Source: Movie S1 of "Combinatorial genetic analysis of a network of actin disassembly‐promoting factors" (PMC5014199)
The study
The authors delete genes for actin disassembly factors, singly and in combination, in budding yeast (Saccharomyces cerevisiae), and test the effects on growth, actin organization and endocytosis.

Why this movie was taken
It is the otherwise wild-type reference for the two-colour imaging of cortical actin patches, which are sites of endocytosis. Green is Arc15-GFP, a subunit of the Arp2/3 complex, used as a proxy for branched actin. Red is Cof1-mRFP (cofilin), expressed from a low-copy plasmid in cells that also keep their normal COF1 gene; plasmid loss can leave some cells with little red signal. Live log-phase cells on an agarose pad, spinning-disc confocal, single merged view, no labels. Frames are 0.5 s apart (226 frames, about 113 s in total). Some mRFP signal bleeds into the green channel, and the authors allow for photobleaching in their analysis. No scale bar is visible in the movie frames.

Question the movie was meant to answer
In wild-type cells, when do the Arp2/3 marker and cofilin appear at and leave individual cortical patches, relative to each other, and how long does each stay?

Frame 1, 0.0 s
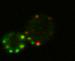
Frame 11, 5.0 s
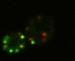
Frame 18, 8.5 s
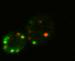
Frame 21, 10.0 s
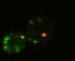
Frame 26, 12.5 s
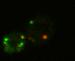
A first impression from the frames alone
A cofilin-dominated body persists for about 45 s, far longer than a patch's late phase. Seen: a spot with far more Cof1-mRFP than Arc15 starts at the cortex beside an Arc15-rich patch, is well inside the cell by 5 s, and recurs in a limited interior region until about 45 s. It often fades and returns within 1-2 s. Known: cofilin normally marks a patch for seconds while its actin is dismantled. Inference: this could be actin-coated vesicles or an endosome, cofilin-saturated actin that is not being cleared, or a Cof1-mRFP aggregate made by the plasmid copy. The first two would mean cofilin can stay bound without rapid disassembly in wild type. Continuity through the dim frames is not proven.

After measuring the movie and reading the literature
One cofilin-rich spot wanders inside a yeast cell
In one of the two wild-type yeast cells in this movie, a single cofilin-rich spot stays away from the visible cell edge for about 35 seconds, fading in and out of view, but the movie cannot say whether it is an actin-coated vesicle or endosome, a clump of the tagged protein or something else.

The tests that would identify this body (z-stacks, membrane and F-actin markers, latrunculin, an mRFP-only control, a second wild-type movie) cannot be run here. What follows is one body, in one of two cells, in one wild-type movie.

The larger cell contains a spot much richer in cofilin than in the Arp2/3 marker. In kymographs it is one smooth line in red, with green following. It wanders over about half a micrometre (scale from Fig 2A). Three early dim spells still leave a weak peak near the line; between 39.5 and 41.5 s it truly vanishes and then returns close by. I accept about 35 s, or about 40 s if that gap is bridged, rather than 45 s. The zone is bright in 62 of 81 frames, against at most 27 for windows elsewhere in the cell. Its dimming is not shared with the other cell.

Several measurements limit the claim. Around 5 s two red spots are visible together, so the cortical origin is not supported. Strict linking breaks the track into 18.5 s and 8.5 s pieces. Most red-dominant detections, 94 of 160, lie elsewhere, and the small cell has a red track near its middle lasting 8 s, or 17 s with loose linking. My tracker favours smooth paths.

Cofilin enrichment with little Arc15 is the ordinary late state of a wild-type patch. Scaled by the patch plotted in Fig 2B, bleed-through explains only part of the body's green. Some Arc15 is therefore probably present, which favours an actin remnant on a vesicle or endosome. This is inference on compressed colour, and a direct regression was inconclusive. A tag clump is possible, since the tag is not fully functional, although bleach-corrected red falls by 44%. Successive patches, or a patch on the near or far cortex, also remain open: published wild-type cofilin lifetimes average 21.5 s and reach about 55 s.

The paper prints this spot in Fig 2A without comment, and its text mentions markers seen inside 'briefly'. The aip1-delta movie has a long-lived spot by the vacuole, but it is almost still and in a mutant, so it is not a repeat. Moving actin-associated endosomes in yeast and persistent cofilin-mRFP rods in neurons are known. I could not open the primary Cof1-mRFP papers, and Table S3 went unread.

The result is a real single case of a known kind. Its identity, and whether cofilin stays bound, are untested.

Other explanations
1. Cof1-mRFP clump from the plasmid copy (about 20%). For: persistent, red-dominant; the tag complements much but not all function. Against: probable residual Arc15 (weak); bleach-corrected red falls from about 2244 to 1253, 44%, which an inert clump would not do, though focus could.
2. Several unrelated late patches crossing one zone (about 20%). For: f80-84 gap, two red objects at f10-11, strict linking breaks the track, shorter internal red spots in the other cell. Against: smooth motion, weak peaks in the earlier gaps, occupancy 62 of 81 frames against at most 27 elsewhere.
3. One long-lived patch on the top or bottom cortex (about 10%). For: single plane; wild-type Cof1 lifetimes average 21.5 +/- 8.9 s and reach about 55 s. Against: it roams about 0.5 um throughout.
4. Lamp flicker or repeated frames: rejected. Bleed-through explains part of the green, not the red.

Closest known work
Nearest opened: PMC5014199, the source. Same: cofilin-rich, Arc15-poor late patches and brief internal sightings. Left as new: one internal spot lasting about 35 s, shown in Fig 2A but not described.
PMC4775215 (opened in part): early endosomes associate with and move along actin cables in yeast; pan1-18TA gathers them in actin clumps. Differs: mutant clumps, no cofilin in the passages read.
PMC3877059 (opened in part): wild-type cofilin-mRFP raises spontaneous persistent rods in neurons. Differs: neurons, raised expression, rods.
PMC8635511, PMC8628263: seen in search only. Title searches did not find Okreglak and Drubin 2007 or Lin 2010; one guessed id was unavailable. Novelty against these is untested.

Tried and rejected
Flicker, repeated frames: rejected. Cortex-to-interior journey: not supported, two spots coexist. Track detection threshold from late frames: lenient, since mRFP has bleached by then, so I rely on the same-frame window comparison instead. Green-on-red regression: inconclusive. Duration alone as the unusual feature: rejected, as green positions last 20-33 s and published Cof1 lifetimes reach about 55 s.
Corrected from my first draft: I had written that the spot fades little beyond bleaching and is the brightest red object in its cell; the first is wrong (44% fall) and the second was not measured.

